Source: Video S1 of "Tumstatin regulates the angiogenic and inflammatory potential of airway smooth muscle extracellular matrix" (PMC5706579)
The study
The authors grow airway smooth muscle cells from people with or without asthma, treat them with tumstatin (a fragment of collagen IV) or a vehicle control, remove the cells, and test how other cells behave on the extracellular matrix left behind.

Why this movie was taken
It is the vehicle-control example for non-asthmatic matrix; companion movies show asthmatic matrix and tumstatin treatment. Primary human neutrophils were seeded in a chamber slide coated with decellularized matrix from non-asthmatic smooth muscle cells given only vehicle (dialysis buffer from the tumstatin purification, with equal endotoxin). A gradient of the chemoattractant IL-8 (100 pg/ml) was applied; the side it comes from is not stated for this movie. The view is a single greyscale panel; no fluorescent marker is described. Images were taken every 30 s for 1 h (121 frames). No clock or scale bar is seen in the frames supplied, and the pixel size is not given.

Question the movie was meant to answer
How do individual neutrophils move over this matrix in an IL-8 gradient, in terms of path length, speed, straightness and direction?

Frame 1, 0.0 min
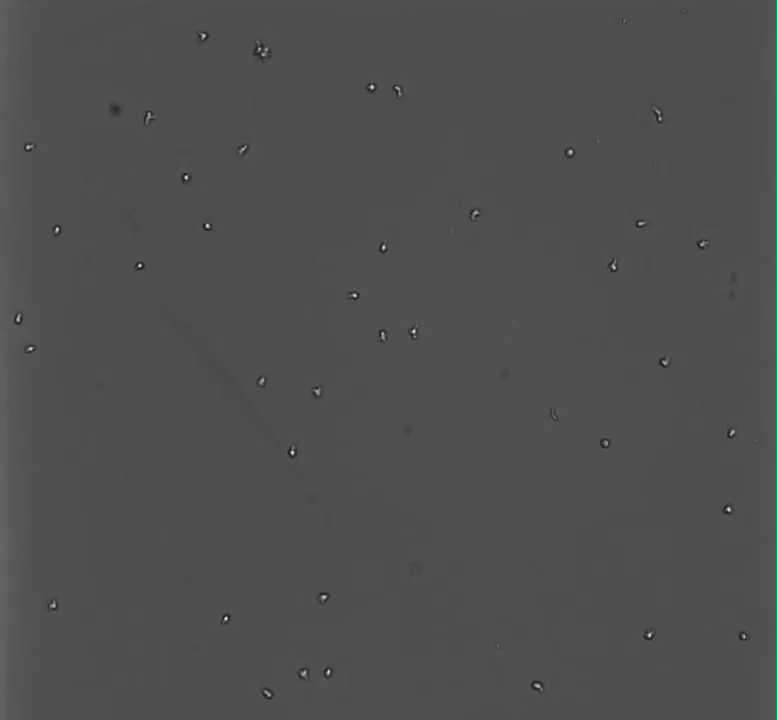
Human neutrophils have settled as sparse, mostly single cells on matrix left by non-asthmatic airway smooth muscle, and most already look activated. Many are elongated or irregular, some with a narrow protrusion or a bent body, whereas only a few remain compact and round, as resting or weakly attached cells would. One small clump near the top probably holds several cells, and one thin, low-contrast cell may be spread flatter than the rest. The matrix itself is not resolved.

In neutrophils generally, IL-8 binds CXCR1 and CXCR2, whose Gi signalling drives PI3K and Rac to build branched actin at the front, while RhoA and myosin II contract the rear. Integrins such as Mac-1 provide traction, so matrix composition can alter speed and persistence, and matrix glycosaminoglycans can also retain IL-8. At 100 pg/ml, roughly 12 pM, few receptors should be occupied, so directional guidance may be weak and noisy.

The experiment tests how this vehicle-control matrix supports crawling, and whether paths are straight and biased. The long axes show no obvious common orientation, but shape alone cannot establish movement or direction. The early polarity could come from IL-8, adhesion or handling during isolation.

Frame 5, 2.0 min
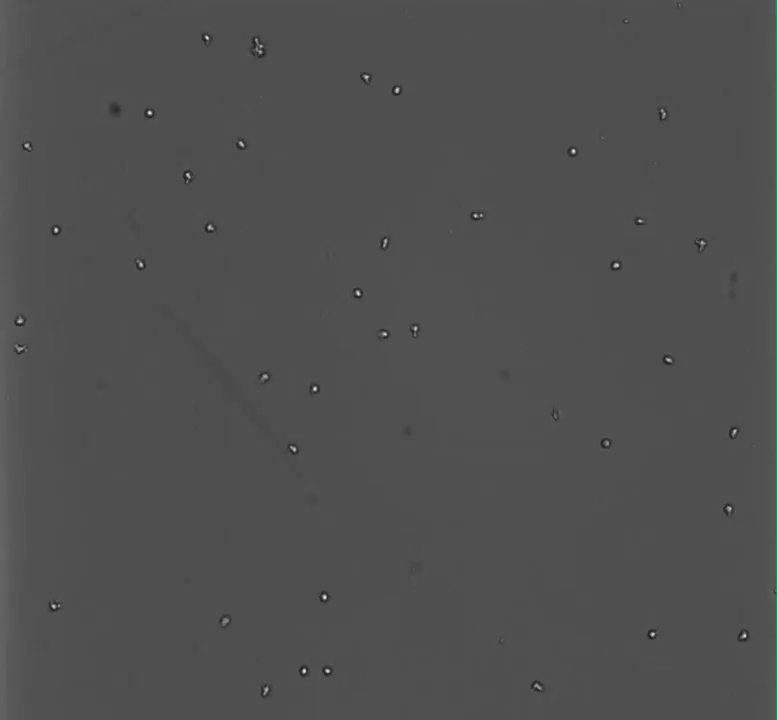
The neutrophils are active but mostly not yet travelling: they push out and withdraw protrusions while staying within about a cell length of where they began. One round cell in the upper left group extends a process within 30 s, then changes its orientation by 2.0 min. A neighbour sends out a narrow projection at 1.5 min that is largely gone 30 s later. An elongated cell higher up rounds off, so a single round profile is a poor sign of a resting cell, contrary to my first note. Two cells remain round throughout, and the thin one barely changes.

Fast turnover like this fits Rac-driven actin fronts that form, compete and collapse under myosin contraction before one dominates; adhesion too weak to hold protrusions could look the same. The clearest displacements, by one cell near the left edge and one in the upper pair, point different ways. No shared bias toward IL-8 is evident yet, though two minutes is short for judging it.

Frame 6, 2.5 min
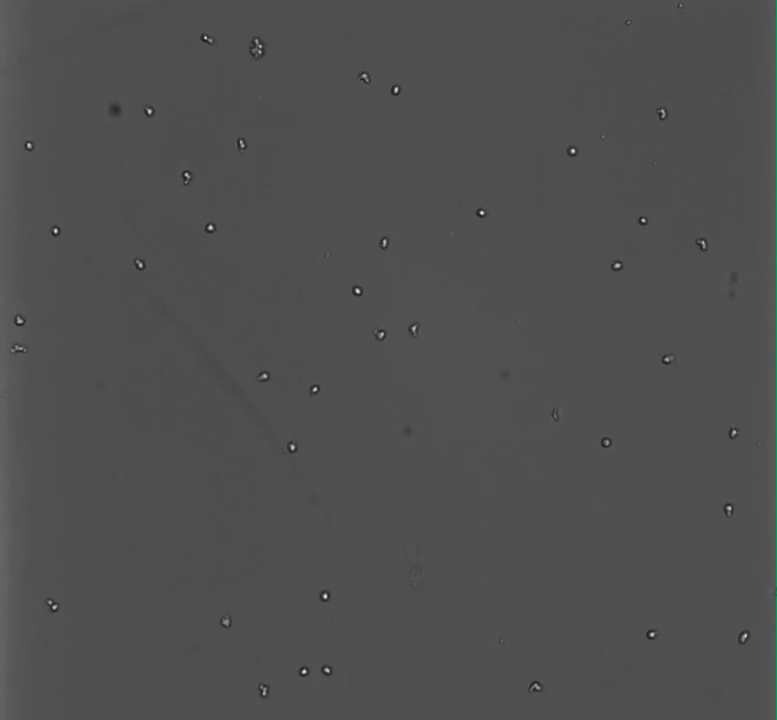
Some neutrophils now appear to complete a short crawling step, in which the body is drawn into a protrusion. The clearest is a two-lobed cell right of centre: within 30 s it becomes compact where its smaller lobe had been, so the rear has closed up on the front. A neighbour to its right also shortens and rounds as it shifts by a fraction of its length. Myosin II contraction with rear detachment probably drives this, so rounding here can be part of moving as well as failed protrusion, which widens my earlier reading.

Other cells still only reshape. A many-armed cell loses projections without advancing, while one below it pushes out a new, fainter lobe and its body stays put. The two persistently round cells and the thin one remain unchanged, so responsiveness or adhesion differs between cells. Displacements elsewhere run in opposing directions, so IL-8 guidance is still not evident.

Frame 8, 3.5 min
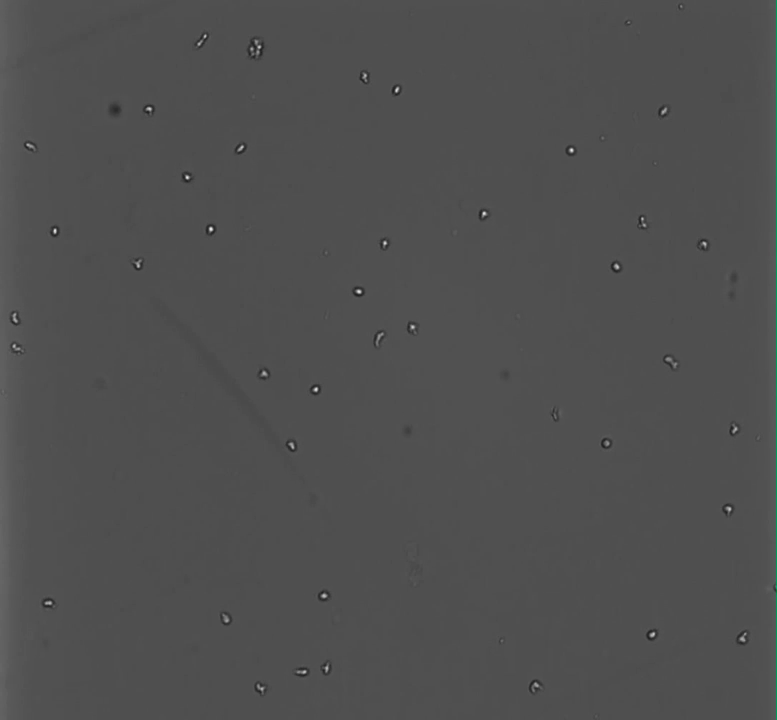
Several rounded neutrophils re-polarise over this minute, so compactness here is often a pause between extensions. A compact cell in the right-hand group stretches out by 3.0 min, then its lower end splits into side lobes by 3.5 min. Two adjacent compact cells near the bottom elongate gradually, but with axes nearly at right angles. A shared IL-8 cue has evidently not aligned even these neighbours, although long axes alone do not identify their fronts.

One cell near the right edge extends within 30 s and then shortens with its body shifted the same way, another crawling step of less than a cell length. Front actin growth followed by myosin-driven rear retraction would explain this. Other cells retract lobes with little net movement, and small shifts still go in different directions. The two round cells and the thin cell remain unchanged, which probably reflects weak activation or poor viability, or limited traction for the round pair.

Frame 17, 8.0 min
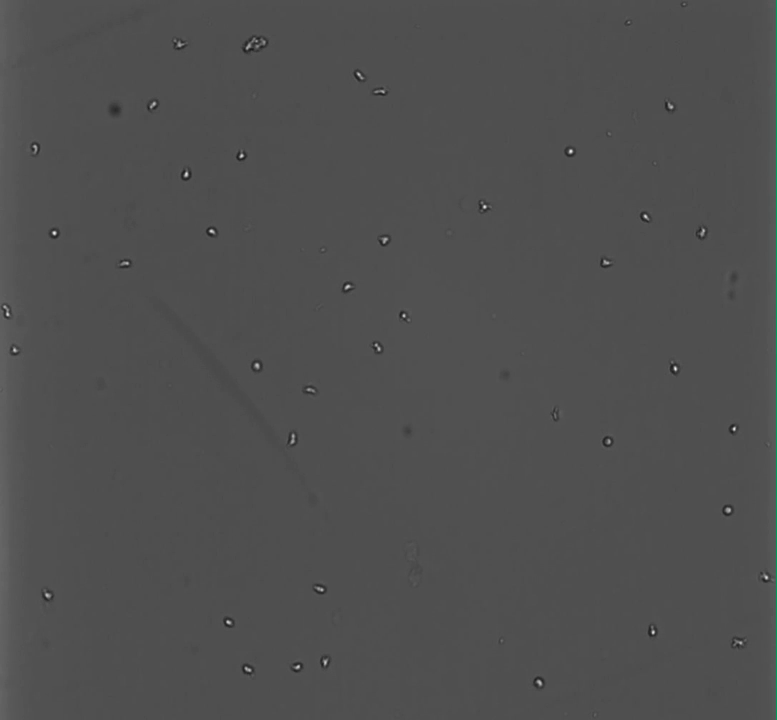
Several neutrophils have now moved from reshaping to net crawling, covering one to two cell lengths in 4.5 min. The leading cells include one at the bottom left of the sparse group, one beside the upper clump, and one entering from the right edge. This is slow for neutrophils, which on permissive surfaces often cover about a cell length per minute.

Net shifts now lean up and left, which modifies my earlier reading of no shared direction. The persistently round pair and the thin cell stay put, arguing against stage drift. IL-8 guidance is a plausible cause, but a few cells move the other way and the source side is unknown.

Paths remain interrupted by repolarisation. A three-armed left-hand cell rounds by 5.0 min, then elongates and swings its axis before moving left. Another stretches sideways at 5.0–6.5 min, collapses, and re-extends nearly perpendicular, gaining little. Such fronts probably form but fail to anchor or win stable Rac dominance. The clump lengthens without dispersing.

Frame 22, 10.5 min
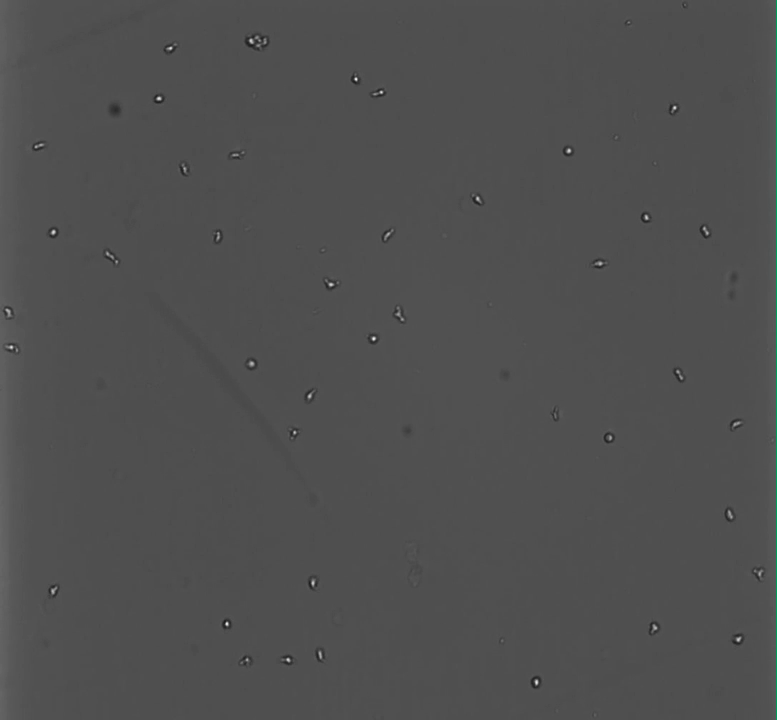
Some neutrophils now hold a direction while changing shape. One in the central group advances left by about one cell length in 2.5 min, even as its axis swings at 9.0 min and its end forks by 10.5 min. Another, on the left, branches in place at 8.5 min, then elongates and moves steadily up and left by about as much. Direction can therefore outlast individual protrusions, probably because the cell retains its front-rear polarity while the actin front splits and reforms.

Most others gain less than a cell length. A central cell moves up until about 9.0 min, then mostly rounds and stalls, while a neighbour swings its axis with little gain.

The up-left lean persists weakly, including in four lower cells, but several others move right or down. That fits noisy IL-8 sensing or chance persistence. A round cell near the right edge elongates from 9.0 min with little displacement, so roundness need not mean poor viability. The thin cell stays put, and the clump only rearranges.

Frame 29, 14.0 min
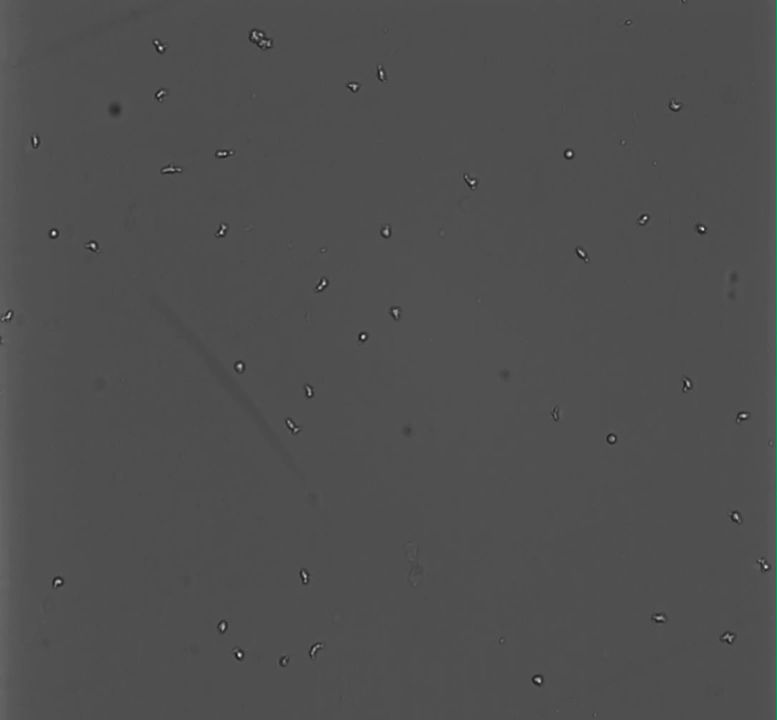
The neutrophils keep crawling in short cycles, and the best movers repeat them along one heading. The left-hand cell already moving up and left shortens by 11.0 min, stretches by 11.5, broadens, stretches again by 13.0 and ends compact, having gained a little over a cell length. That rhythm fits actin-driven extension alternating with myosin-driven rear retraction while polarity is retained. Higher up, a cell shows how an axis may be chosen: it rounds, has three arms by 13.0 min, then resolves into one long left-right body, probably as one front outcompetes the others.

One round cell left of centre glides left by about its own diameter while staying compact, so compactness need not mean a pause; its front may be too small to resolve.

The largest gains still lean left or up, but several cells toward the right edge move right, up or down, so IL-8 bias remains uncertain. The thin cell stays fixed, as does the round cell nearest the left edge. The clump rearranges without dispersing.

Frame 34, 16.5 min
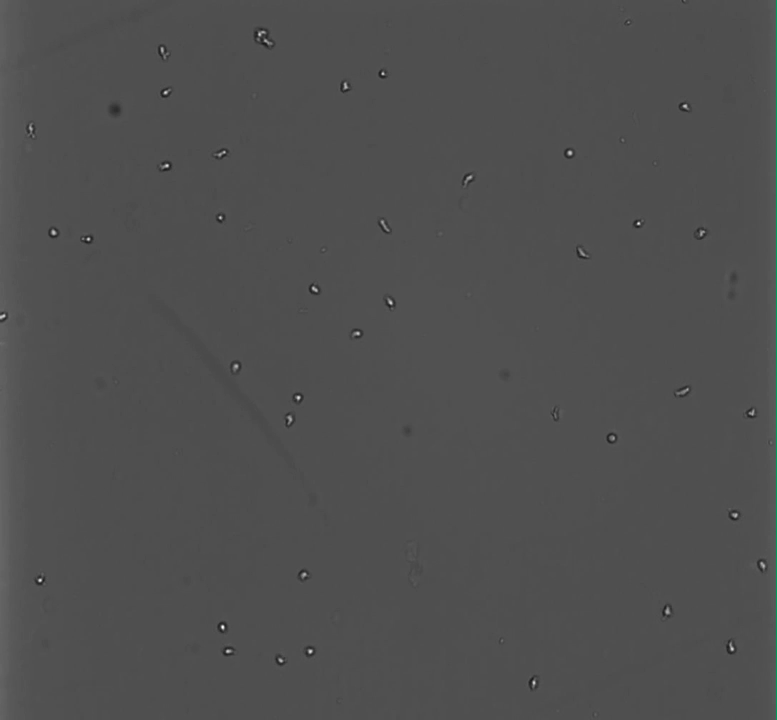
The neutrophils are still polarising faster than they travel: most gain less than a cell length in 2.5 min, and many end more compact than they began. The cell that had resolved into a long left-right body shortens by 15.0 min and stays lobed with only a slight left shift, so the single axis I took as a winning front did not bring sustained crawling. Another, upper right of centre, stretches to its longest at 14.5 min, bends and shortens until 16.0 min, then begins to re-extend nearly perpendicular by 16.5 with almost no gain. Its new front probably formed as the old polarity collapsed under myosin contraction.

A few cells persist. The lower-left one moves left by more than a cell length while remaining short, and one in the left group stretches upward, advances, then contracts into a compact body, as in front extension followed by rear retraction.

The left lean holds mainly among left-hand and central cells, whereas several toward the right edge move right or down. That patchiness weakens the case for one shared IL-8 direction. The thin cell and several round ones stay fixed.

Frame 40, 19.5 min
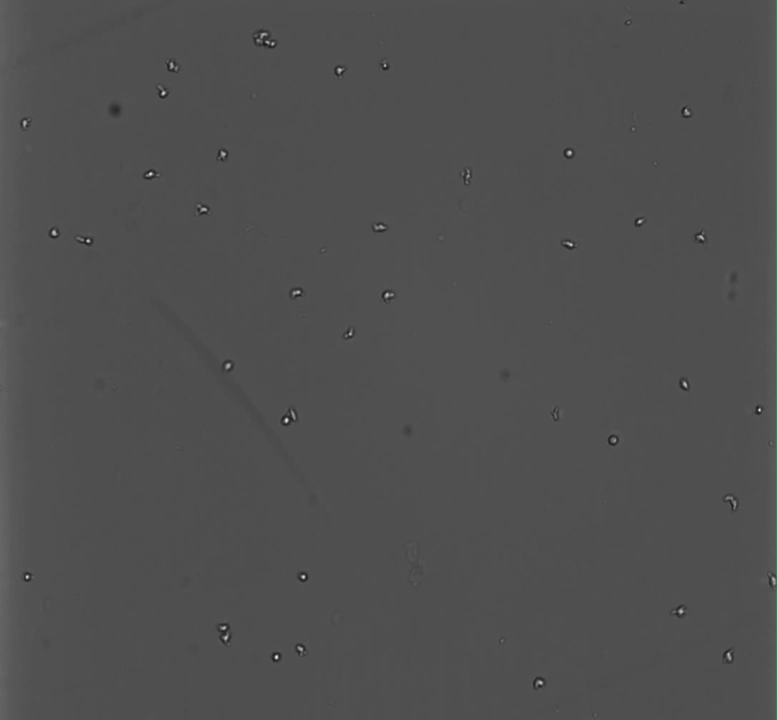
Two pairs of neutrophils have now closed their gaps. In the left-central pair the upper cell stretches and moves down onto its compact neighbour, arriving at about 18.0 min and staying beside it. In the bottom-left pair the lower cell creeps up until the two nearly touch by 19.5 min. Neutrophils elsewhere can attract one another with LTB4, but these pairs were already neighbours, so chance contact is as likely.

A compact cell on the left shows a full start: it elongates by 17.5 min, branches by 18.5 and gains over a cell length up and left. Its front probably re-forms by splitting without losing overall polarity. Another in the upper centre instead rounds at 18.0–19.0 min, then re-extends left-right with little gain.

The left or up lean persists, including one cell right of centre, but a top-left cell moves down and right, and two near the right edge move right. IL-8 bias remains weak at best. Several round cells and the thin cell stay fixed.

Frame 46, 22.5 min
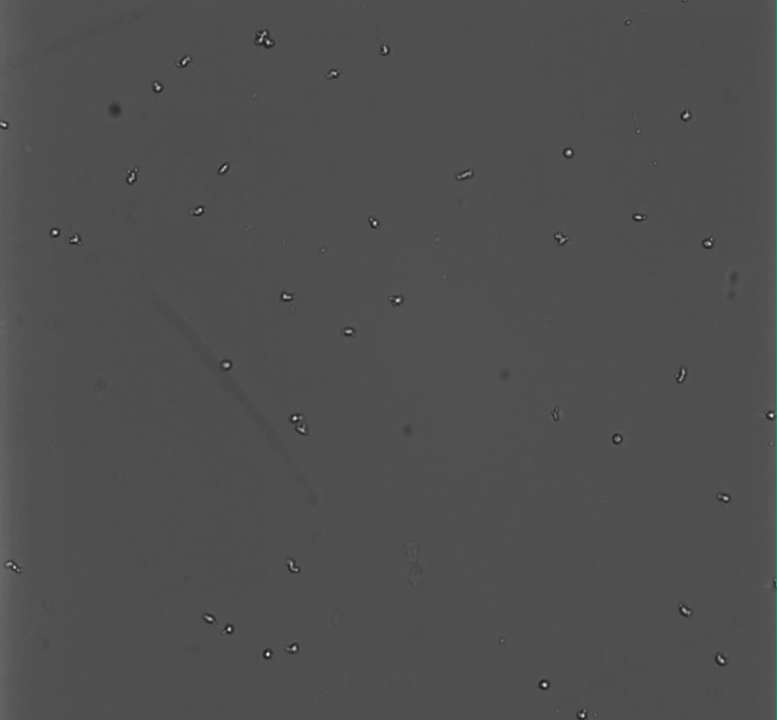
The neutrophils still move in brief cycles, and contact between neighbours does not reliably hold them together. The bottom-left pair touch and lie end to end by 20.5–21.0 min, but separate from 21.5 min as the upper cell crawls up and left. The left-central pair stay together, swapping relative positions and edging right and down. This weakens the case for LTB4 attraction in the first pair; chance contact explains both, though local adhesion could hold the second.

On the left, one cell rounds at 20.5 min, stretches left-right by 21.0, gains over a cell length leftward, then branches and turns upright by 22.5. Its upper neighbour starts compact, elongates and moves down. Rac-driven fronts probably keep splitting, letting direction change after each run.

Two compact lower cells elongate and advance up and left, so the lean persists there. Several right-hand cells move right or down, others left or up, so a shared IL-8 bias remains unproven. The thin cell and some round ones stay fixed.

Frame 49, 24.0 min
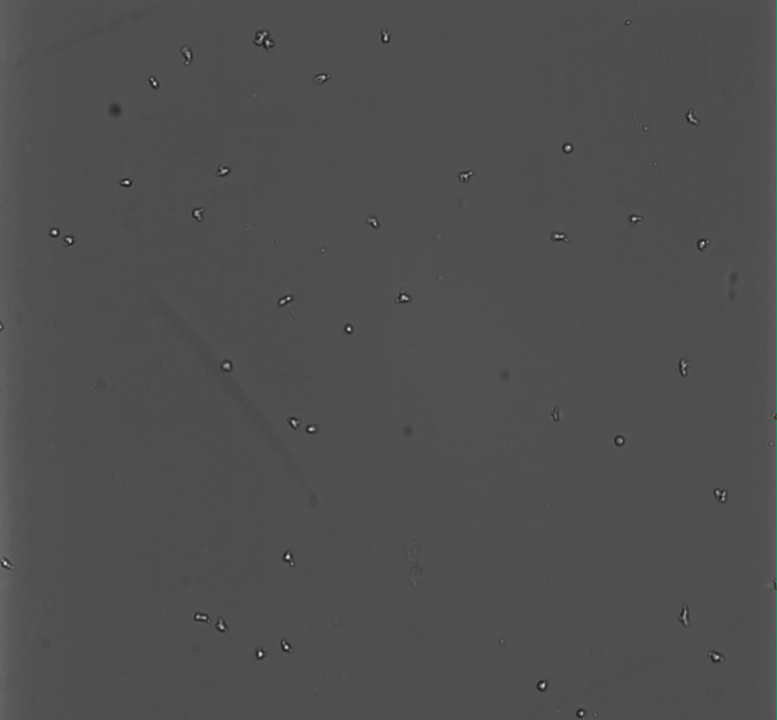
The left-central pair of neutrophils has now come apart: the lower cell stretches by 23.5 min and crawls right, opening a clear gap by 24.0, while its partner stays near the contact site. Any adhesion between them was therefore weak and reversible, so my earlier suggestion of local adhesion loses ground to chance contact.

The clearest runs are in the upper field. One cell gains about a cell length leftward while bending and re-stretching, and its neighbour moves a similar distance up while keeping a short upright body, probably with one stable front. In the lower left, six cells, including both members of the bottom-left pair, shift left or up by smaller amounts. This local agreement supports the lean there, but right-hand cells still scatter left, right, up and down, so IL-8 bias remains unproven.

Others still repolarise with little gain: one left-hand cell swings and becomes three-armed, and a central one rounds by 23.0 min and stalls. The thin cell stays fixed.

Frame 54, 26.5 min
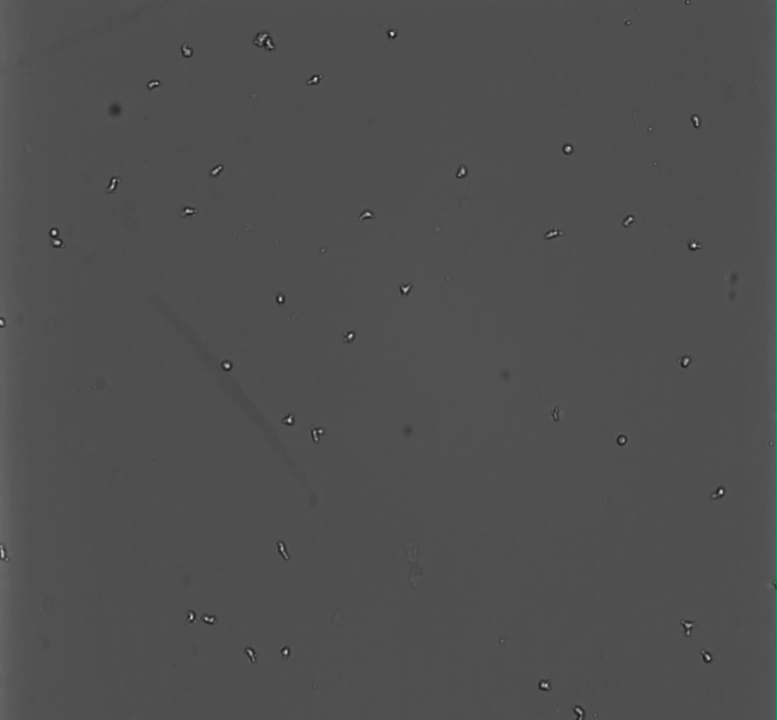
The leftward lean of the neutrophils is now broader, though still weak. The lower-left pair moves left by roughly half to one cell length, both cells compact at 25.0 min, and the trailing cell re-extends by 26.0 without closing the gap. Myosin-driven rear retraction followed by a new actin front would explain this. Four right-hand cells also shift left, modifying my view that the lean was mainly left-sided. Fixed round cells rule out drift, but others there move down or up, so IL-8 guidance remains possible rather than shown.

At the far left, one cell crawls onto its stationary round neighbour by about 26.0 min. The round cell neither reshapes nor moves, so LTB4 recruitment and chance contact remain open.

Near the bottom edge, two compact cells become lobed or elongated from about 25.0–25.5 min with little gain: they can polarise, but not yet travel. A left-central cell instead rounds and stalls.

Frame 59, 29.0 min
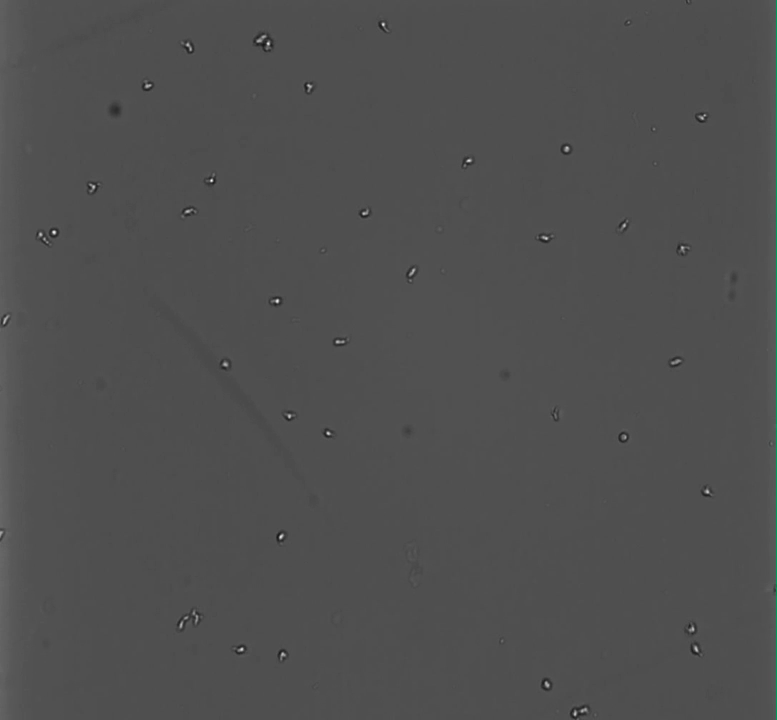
The leftward lean of the neutrophils strengthens, and their contacts remain brief. At the far left, the crawling cell slips around its round neighbour from about 27.5 min, branches, and lies mostly clear of it by 29.0. The round cell did not hold it, which favours chance contact over LTB4 recruitment. The bottom-left pair touch again from about 27.5 min as the trailing cell catches up, so with both members heading left, re-contact needs no mutual attraction.

The fastest cell, in the left group, gains over a cell length leftward and ends branched. On the right, five cells move left by roughly half to one cell length while fixed round cells shift little. This agreement makes a shared IL-8 cue more plausible, but two upper cells move up and right, and one of the separated left-central pair keeps going right.

A lower-central cell rounds, stretches upright by 28.5 min, then compacts about a cell length higher, probably front extension followed by myosin-driven rear retraction. Others, such as the cell left of centre, swing with little gain.

